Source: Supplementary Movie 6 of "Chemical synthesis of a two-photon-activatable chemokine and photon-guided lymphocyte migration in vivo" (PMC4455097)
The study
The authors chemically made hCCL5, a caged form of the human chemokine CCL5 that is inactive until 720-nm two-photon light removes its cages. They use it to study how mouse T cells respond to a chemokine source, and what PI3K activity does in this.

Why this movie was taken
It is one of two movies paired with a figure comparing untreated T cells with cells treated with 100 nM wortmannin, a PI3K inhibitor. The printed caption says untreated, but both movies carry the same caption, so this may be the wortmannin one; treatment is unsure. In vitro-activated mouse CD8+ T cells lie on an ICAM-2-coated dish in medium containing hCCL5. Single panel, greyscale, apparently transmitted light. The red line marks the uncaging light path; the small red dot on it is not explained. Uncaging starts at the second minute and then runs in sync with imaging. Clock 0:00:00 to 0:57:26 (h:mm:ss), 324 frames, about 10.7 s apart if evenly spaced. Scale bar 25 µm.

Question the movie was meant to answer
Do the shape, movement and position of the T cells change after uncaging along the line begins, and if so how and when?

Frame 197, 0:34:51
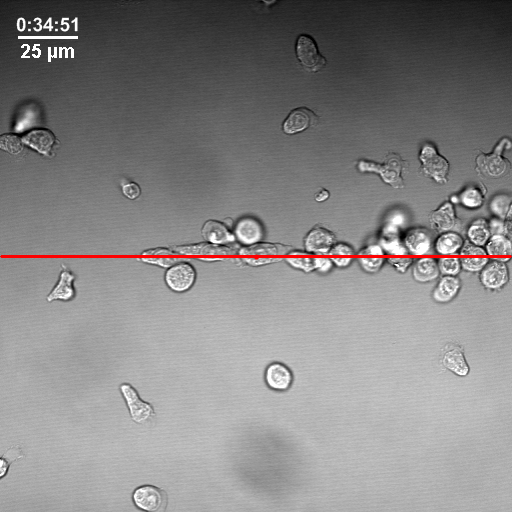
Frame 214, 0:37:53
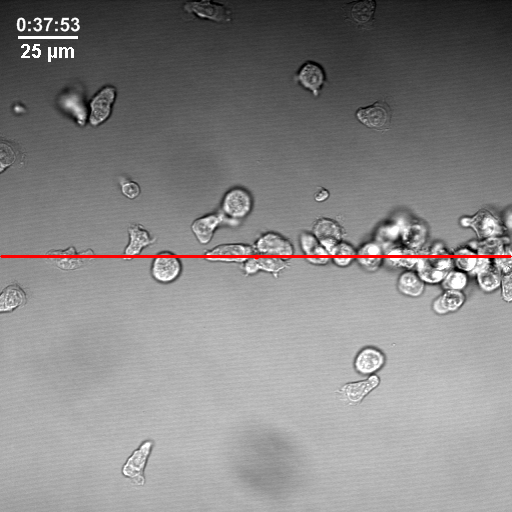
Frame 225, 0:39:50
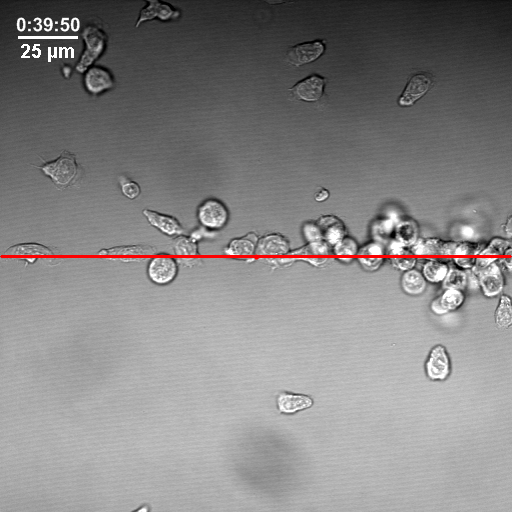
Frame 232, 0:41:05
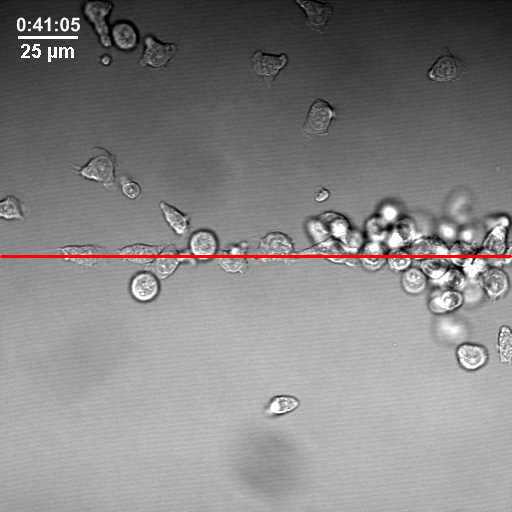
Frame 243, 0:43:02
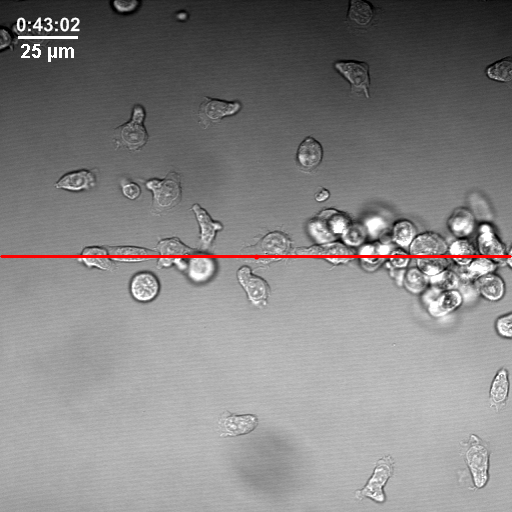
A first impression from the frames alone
Some cells reach the source, then repolarise away and leave at full speed while others arrive beside them. Seen: one cell reaches the line by 29:42, crosses, flattens on its far edge, then sends a new veil outward and leaves within about 2 min; about frame 249 an approaching and a retreating cell pass in nearly the same place; later deserters retreat with broad veils and trailing uropods. Opposite behaviour at one place and time argues against local gradient strength as the only cause. Inference: a cell-specific state such as receptor desensitisation, internalisation or dose-dependent reversal of direction. One deserter near 35 µm probably returned by 37:21, suggesting recovery.

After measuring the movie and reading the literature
A few T cells leave the chemokine line
In a dish where T cells gather on a light-made line of the attractant CCL5, three cells moved from the line to 38 to 62 micrometres away, one of which walked back; why they left is untested, and the known loss of direction close to a source could explain it as well as a refractory state.

T cells in this movie gather on a line where a laser keeps releasing active CCL5. The first reader saw some arrive, turn and walk off while others came in, and suspected a cell-specific state such as receptor desensitisation. The tests that idea needs cannot be run here: there is no movie without uncaging, only 11 frames before it, no receptor or chemokine readout, and the dwell time of only one leaver is known.

What is seen is narrower. Three cells went beyond 30 um in roughly 1,240 cell-minutes near the line, so staying is the rule and no time trend can be tested. A peels off the upper edge at frames 176-180 after a cell has arrived there at 168. Two cells overlap in between, so arriver and leaver may differ. A walks to 38 um and rejoins the right-hand cluster by 213, which supports the reader's suspected return. E, before the stated window, comes from below, straddles the line for about a minute and goes straight through with the same front, later reaching 62 um. D emerges under the cluster and reaches 42 um. B slips only 15 um and stops. The claimed opposition at frame 249 fails: the two cells were on opposite sides of the line and both moved down. One better pair exists at 288-296.

By the same 30-um criterion, one cell in Movie 5 repeats it. In Movie 2 two cells leave the heart's cleft but were followed only 10-20 um. They are dimmer in dsRed than one newcomer, as a longer stay under the light might give, but starting brightness is unknown and a wider census was inconclusive.

The plainest account is weak guidance at the crest of a source: a polarised cell runs through or turns by chance and may be caught again. E's passage and A's return fit. Against it, E and D go far for an overshoot, and the few tracked cells 8-20 um out mostly still point at the line. Desensitisation remains possible. Repulsion is unlikely, since most cells stay.

The paper's text and Fig. 3 do not mention exits. The nearest published result is CTL swarming, where cells closest to a CCR5-ligand source appear to lose directional bias and the model needed cell-specific desensitisation thresholds. What is left as new is three single cells leaving a defined CCL5 line, one rejoining. The cause is untested.

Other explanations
1. Cell-specific CCR5 desensitisation or internalisation (about 30%). FOR: two cells leaving the heart cleft are dimmer in dsRed (45-46 and 100-111) than one arriving (167-177), as a longer stay under the light might give; the single in/out pair at 288-296. AGAINST: A rejoined within minutes; E was at the line only about 1 min; most cells stay for tens of minutes; starting dsRed differs between cells and grey cells were present early, and the census of grey and red cells gave no clear trend. Overlaps with the best explanation, since a desensitised cell moves as if unguided.
2. Active reversal or repulsion at high dose (about 5%). FOR: leavers have a leading veil and trailing tail. AGAINST: most cells on the line stay; E did not reverse; A came back.
3. Crowding, contact or local depletion of chemokine by the cluster (about 10%). FOR: B, C and D happen beside other cells. AGAINST: E crossed in a sparser stretch. Chemokine not measured.
4. Light damage by 720-nm scanning (about 5%). FOR: cells on the line are lit repeatedly and look bleached in Movie 2. AGAINST: leavers look polarised and move at normal speed.
Stage drift is excluded: debris stays fixed.

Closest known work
Nearest: PMC7669268 (opened by search terms). Mouse CTLs drawn by CCR5 ligands CCL3/CCL4; those closest to the source seem to lose directional bias, which the authors suggest could be excess ligand or CCR5 internalisation; their model needs agent-specific desensitisation thresholds above which agents revert to unbiased motion. Same: cell type, receptor family, weak guidance near a source, variation between cells. What is left as new: single CD8+ T cells seen leaving a defined, continuing CCL5 line (3 cells), one rejoining.
PMC3064588 (opened): human T cells move away from a CCL19 gradient in a CCL21 background, modelled by CCR7 desensitisation. Other receptor, two-ligand field.
PMC6856356 (opened): zebrafish neutrophil clustering and dispersal by Cxcr1 internalisation and sustained Cxcr2; says tracking points to random dispersal rather than repulsion. Other cell, in vivo.
PMC3413999 (opening only, not opened): drift-diffusion test of directed against random neutrophil departure.
PMC8033042 (search terms found no passage, so not read).

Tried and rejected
First segmentation failed in the dark upper field and was rebuilt with row-wise noise thresholds. Automatic tracking and shell crossings lose cells near the line by merging and missed known exits, so they are not evidence of absence. Attraction falling with time was looked for and not found: index at 35-55 um -0.16, 0.13, 0.47, -0.03, 0.53, 0.09 by period; this is noisy and also gives no steady guidance at that range. At 8-20 um the index is mostly positive, against a flat field there. The grey/red census in Movie 2 was inconclusive. Seeds and exit counts were made by eye once, not blind.

